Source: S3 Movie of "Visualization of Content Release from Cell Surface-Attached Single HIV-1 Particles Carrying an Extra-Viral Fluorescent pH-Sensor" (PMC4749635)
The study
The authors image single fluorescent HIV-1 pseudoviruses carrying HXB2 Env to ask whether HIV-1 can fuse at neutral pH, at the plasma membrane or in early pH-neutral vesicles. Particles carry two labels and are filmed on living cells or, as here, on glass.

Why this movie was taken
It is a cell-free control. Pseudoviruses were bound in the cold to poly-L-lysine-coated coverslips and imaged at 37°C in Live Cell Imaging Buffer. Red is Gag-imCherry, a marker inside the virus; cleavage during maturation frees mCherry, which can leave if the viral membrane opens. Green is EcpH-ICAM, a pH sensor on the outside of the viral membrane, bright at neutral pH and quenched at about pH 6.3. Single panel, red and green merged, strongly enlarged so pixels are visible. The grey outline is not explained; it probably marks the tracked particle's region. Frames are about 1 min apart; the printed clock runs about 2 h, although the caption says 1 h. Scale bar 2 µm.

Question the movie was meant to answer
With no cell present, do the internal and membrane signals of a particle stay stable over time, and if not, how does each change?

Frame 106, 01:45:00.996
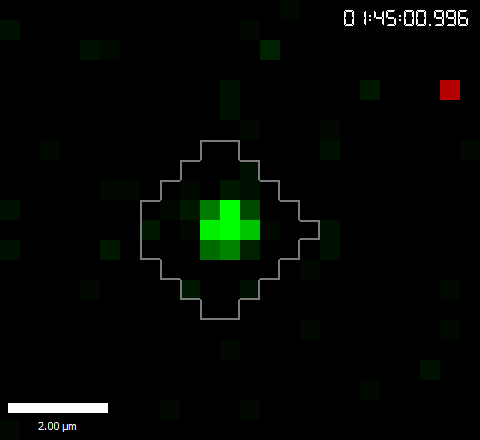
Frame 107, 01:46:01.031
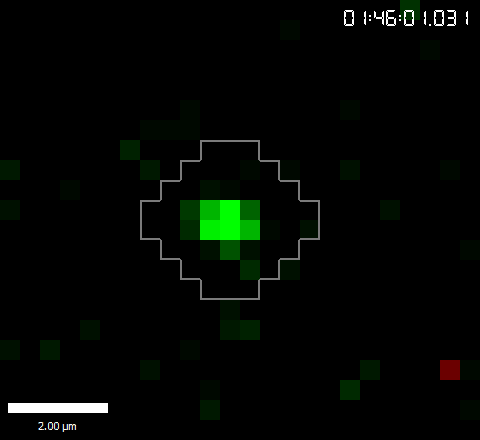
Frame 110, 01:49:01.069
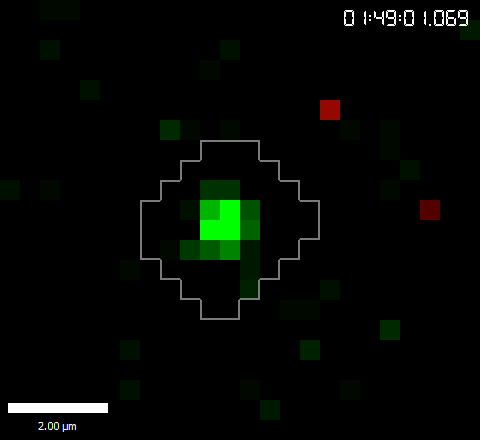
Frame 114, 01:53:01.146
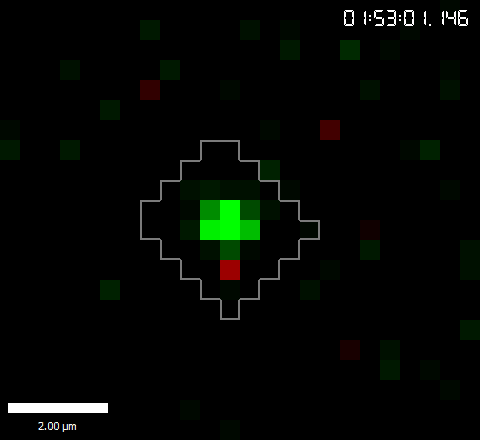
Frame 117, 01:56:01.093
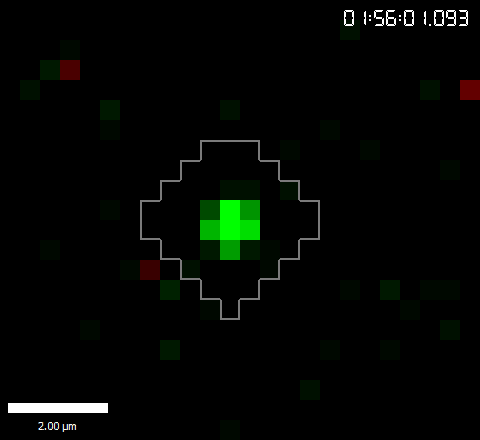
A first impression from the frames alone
Abrupt, lasting loss of the interior marker with no cell present, while the membrane label stays. Seen (from the full sequence described in the notes; the sheets show the state at 1:42 and 1:45): mCherry is strong at 1:43, absent at 1:44 and does not return at the particle by 2:00, while EcpH-ICAM keeps its position and roughly its brightness. Established: cleaved mCherry leaves an opened virion and membrane-anchored ICAM does not. Inference: after more than 100 minutes of stability the envelope opened spontaneously, with no receptor, target membrane or acidification. On a cell this would closely resemble fusion inside a pH-neutral endosome, so the control matters for how such events are classified. The event falls in the second hour of the printed clock, beyond the 1 h given in the caption. The movie may also have been chosen because it shows this event, so it gives no rate. Departure of an adjacent mCherry-only particle is not excluded.

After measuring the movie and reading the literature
Virus on bare glass suddenly loses contents
After 103 stable minutes on glass with no cell present, one HIV-1 pseudovirus lost its internal red marker between two frames a minute apart and kept its green membrane label, an event the authors themselves filmed, plotted and explained as spontaneous leakage.

This is one event in one particle. Direct tests of cause cannot be run here: the movie has no permeability reporter, no capsid label, no change of light dose or coating, and one frame per minute.

A single HIV-1 pseudovirus sits on polylysine-coated glass, with free mCherry inside and a pH-sensitive green protein anchored in its membrane. The first reader saw the inside marker vanish while the membrane marker remained, and inferred that the envelope opened without a cell.

The pixels bear out the observation. Red at the particle averages 1126 units for 104 frames and is zero in 16 of the next 17. The fall takes one one-minute interval. Green stays in place. It is 3-5% dimmer afterwards, but mainly after frame 112, and 21 of 70 earlier split points show as large a step. The red channel still recorded noise in all 17 later frames, none of it a spot moving away. The display is clipped, but the authors' intensity trace is flat until about 103 minutes and then drops once.

S2, on a cell, repeats the change in one particle: red falls within about five 3-second frames while green persists. S1 shows the reverse, green switching with pH while red persists. Acid quenching therefore cannot explain S3.

The best explanation is release of free mCherry through a spontaneous membrane defect, about 93% likely for this particle. The loss is seen; the opening is inferred; its trigger is untested. The main rival, about 4%, is departure of a red-only neighbour. Red sits left of green, but a leftward offset recurs in S1 and S2, pointing to channel misregistration; a small vertical offset does not recur, and shared stage motion weakens the finding that both colours move together.

None of this is new. Figure 8A shows these very frames, 8B plots this particle, and 8C-E give the rate (1.03% per hour, against 0.12% with another label), the two-hour kinetics and the relation to ICAM brightness. The text cites S3 Movie as spontaneous release and concludes that this background prevents reliable detection of fusion at neutral pH, which is the reader's concern. The survival curve the reader wanted is in effect Figure 8D. The authors' inhibitor and CD4-negative controls are in Figure 7. A later study by the group lowers the ICAM dose; an earlier one shows that protease-inhibited particles keep their marker on saponin treatment.

The observation is confirmed and the interpretation supported, and both belong to the source paper. The cause of the instability, and whether the capsid opens too, remain open.

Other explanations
1) A separate mCherry-only particle inside the same blurred spot left: about 0.04. For: red sits 0.63 block (about 0.26 um) left and 0.20 block up of green; departure upward or out of view within a minute is not excluded. Against: red and green positions move together (x: r = 0.82; frame-to-frame r = 0.46; y weaker, r = 0.35 and 0.23), though shared stage motion would give this too; the x offset recurs in the other movies, about -0.64 block in S1 (234 spot-frames) and -0.37 in S2 (275 frames of one particle), so it is mostly channel misregistration; the y offset does not recur (+0.15 and +0.04). No displaced red spot. 2) Photobleaching: <0.01; flat, then complete loss in one interval. 3) Missed or defocused red exposure: <0.01; 17 frames, red noise present, green sharp. 4) Gradual decline hidden by clipping: <0.01; Fig 8B is flat before the drop. 5) Acid quenching: excluded, since it removes green, not red (S1; Fig 2B). 6) Light damage as trigger of the opening: not separable from spontaneous opening here, no light-dose test; it changes the cause, not the release.

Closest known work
Nearest: PMC4749635 itself (text passages and Figs 1, 2, 6-8 opened): identical event, same interpretation; nothing is left as new. PMC10510587 (passages opened): same group, same labels plus DiD; discusses the earlier spontaneous virolysis, cuts EcpH-ICAM plasmid ratio threefold; differs in studying fusion on cells. PMC3739801 (passages opened): coverslip-bound Gag-iCherry/EcpH-ICAM particles lose iCherry after saponin, and saquinavir-treated Gag-iGFP particles do not release; differs in that lysis is induced. PMC6039174 (passages opened): immobilised HIV particles lose GFP from one frame to the next at random times after a pore former, about 13% staying in closed capsids; differs in induced permeabilisation and label.

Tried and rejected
Red particle leaving after frame 104: none in 17 of 17 frames, only isolated noise blocks. Decline before the drop: none in displayed data or Fig 8B. Focus or stage shift at the drop: centroid shift about 0.15 block. A green step at the drop: not established; 21 of 70 earlier split points have as large a step, and the decrease falls mainly after frame 112. Two-particle reading of the red-green offset: the x offset recurs in S1 and S2, the small y offset does not. Noise blocks outside the particle rise with time (red 0.1 to 1.6 per frame, green 7 to 23); red had already reached 0.7 per frame in 81-104, before the drop, and is scattered, so I read it as background drifting against a fixed display threshold, not released mCherry (inference).

